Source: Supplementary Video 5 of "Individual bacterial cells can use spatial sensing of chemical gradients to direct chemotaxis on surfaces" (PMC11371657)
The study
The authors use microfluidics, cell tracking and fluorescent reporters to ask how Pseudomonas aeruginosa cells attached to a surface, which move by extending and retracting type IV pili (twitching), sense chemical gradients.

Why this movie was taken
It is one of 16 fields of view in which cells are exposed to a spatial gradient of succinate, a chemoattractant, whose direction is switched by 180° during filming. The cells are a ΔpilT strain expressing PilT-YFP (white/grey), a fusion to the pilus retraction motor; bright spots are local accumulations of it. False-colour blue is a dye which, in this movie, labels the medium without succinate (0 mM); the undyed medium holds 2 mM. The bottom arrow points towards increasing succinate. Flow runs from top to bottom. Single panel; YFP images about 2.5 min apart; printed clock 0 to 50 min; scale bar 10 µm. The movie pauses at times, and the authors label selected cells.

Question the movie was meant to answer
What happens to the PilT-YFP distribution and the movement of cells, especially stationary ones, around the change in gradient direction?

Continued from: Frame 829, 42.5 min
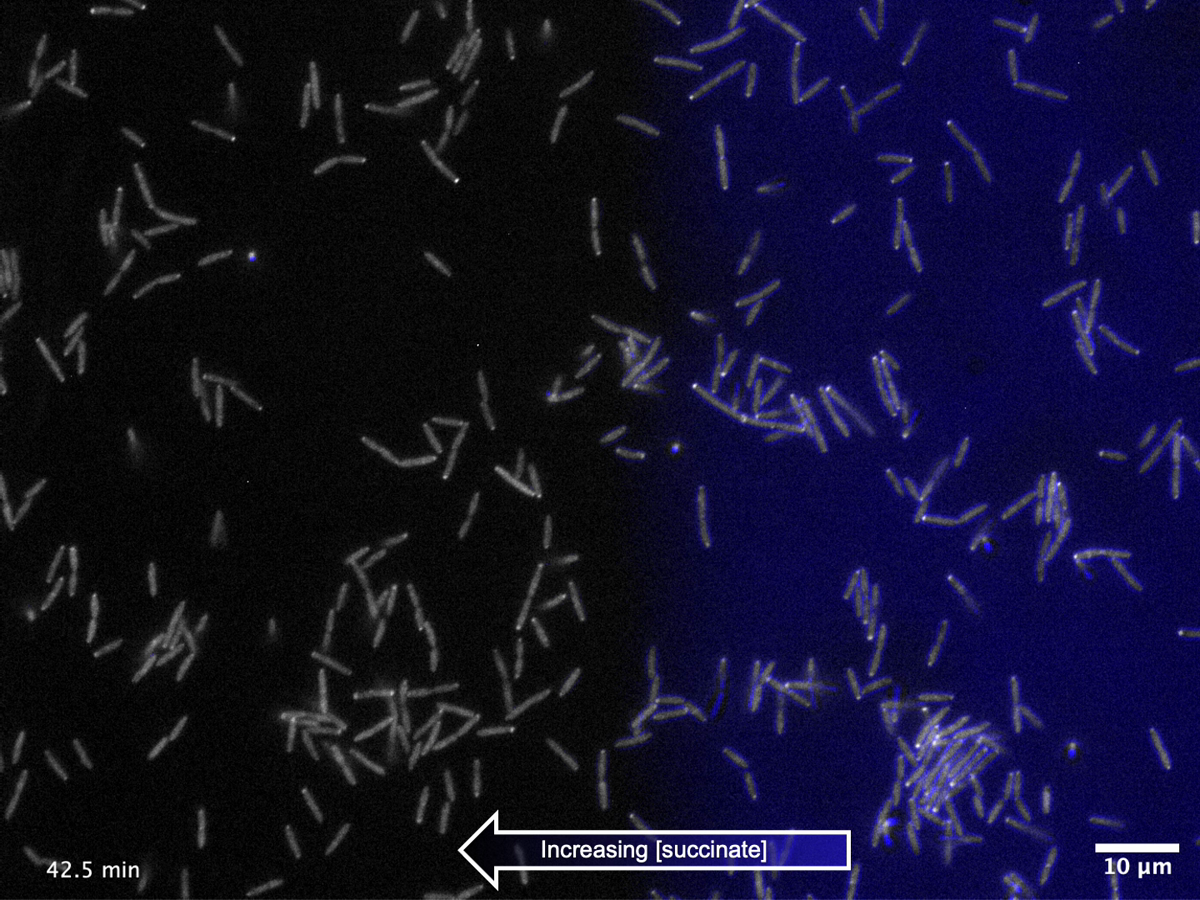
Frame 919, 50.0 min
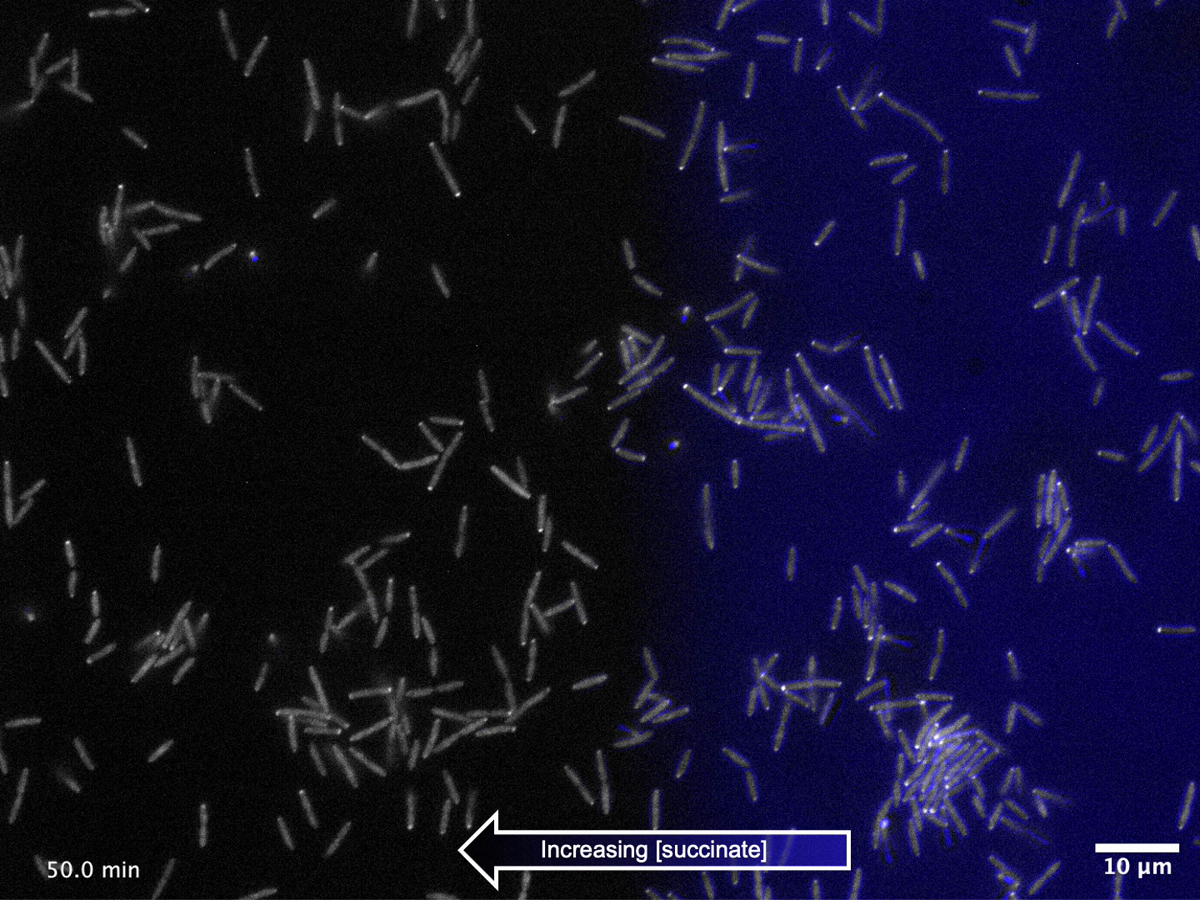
Cells on the succinate-poor side are still pulling themselves up the reversed gradient as the movie ends: seven isolated rods there make a noticeable shift toward succinate and one away, while most clustered cells hold their places. Beside the chain, the steep rod with the very bright pole has stopped, but the rod next to it climbs about 3 µm toward succinate and 4 µm upstream, with a bright PilT-YFP spot at its leading pole from 45.0 min. Pilus retraction is the likely cause, since flow opposes part of that path. About 30 µm inside the dye, another rod advances roughly 3 µm with its bright pole leading, mostly in the first 5 min. Cell 10 gains another 3 µm, and the tilted rod nearer the upstream side continues the same way.

Stationary cells add PilT evidence. Cell 1 is now brighter at the pole facing succinate in all three images, about 1.3 times its mid-cell signal against 1.0–1.1 at the pole that was brighter before the switch. Cell 2, in place since the switch, has gained an up-gradient spot nearly as bright as its old one.

The chain's bright end creeps another micrometre while the dye edge stays roughly in place, so a large local succinate change need not be driving it. Below it, the nearly stationary daughter of the former creeping cell now has a spot at its up-gradient pole, made at division, but its old down-gradient pole stays at least as bright. These changes fit spatial sensing, though brief temporal cues earlier in the switch remain possible.

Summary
*P. aeruginosa* cells twitch by extending type IV pili, attaching them and retracting them with PilT, so each cell is pulled toward its active pole. A PilT-YFP spot marks where motor gathers, not whether a pilus is pulling. From 0 to 17.5 min, under the original gradient, isolated rods that travelled went mostly toward succinate (24 with a net shift up the gradient, 5 down), while clustered cells held their places. Unipolar, bipolar and diffuse patterns coexisted, but clearly polarised rods more often had their bright pole up-gradient. At 20 min the authors marked 14 cells. At 22.5 min the dye cleared, so the undyed 2 mM stream probably filled the field, with motor still at the old poles in the cells I could read. By 25 min the gradient pointed the other way and was still settling. From about 30 to 50 min, cells on the new succinate-poor side moved up the new gradient, and a few marked cells shifted PilT toward their new up-gradient pole.

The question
This movie answers it largely, with few cells. For PilT, cell 10 switched its brighter pole between 30 and 32.5 min after moving less than 2 µm, then travelled up-gradient with that pole in front. Cell 1, which stayed in its cluster, lost its old bright pole and by 45 to 50 min was brighter at the pole facing succinate. Cell 2 added an up-gradient spot without losing its old one. These changes took minutes to tens of minutes, and I could not read every marked cell; 13 of 14 correct is the authors' scoring. For movement, after 25 min isolated rods well inside the dye went toward succinate 11 to 2, but those on the undyed side and in the fade still mostly went the old way (16 to 5). Cell 1 had little net displacement while its motor polarity changed, which fits spatial sensing. The switch also changed succinate over time, so temporal sensing is not excluded by this movie alone.

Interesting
First, motor polarity and movement were only loosely coupled. One cell kept its bright up-gradient pole while creeping in bursts for over 20 min, then almost stopped when the gradient turned, still with that pole bright. PilT may gather without productive retraction, perhaps because pili fail to attach. I am fairly sure of the observation, less of the cause. Labelled pili imaged with PilT-YFP every second would test it.

Second, the up-gradient response after the reversal was confined to the succinate-poor side. High succinate may saturate sensing on the other side, falling succinate may promote repolarisation, or old headings may simply persist. Confidence in the asymmetry is moderate, in the cause low. Tracking all 16 fields, plus uniform succinate step-downs, would test it.

Third, that creeping cell divided between 27.5 and 30 min; the daughter kept the old bright pole facing down-gradient and later gained a spot at its division-made, up-gradient pole. Pole age may therefore compete with the gradient. This is a guess from one cell. Following lineages in uniform medium would test it.

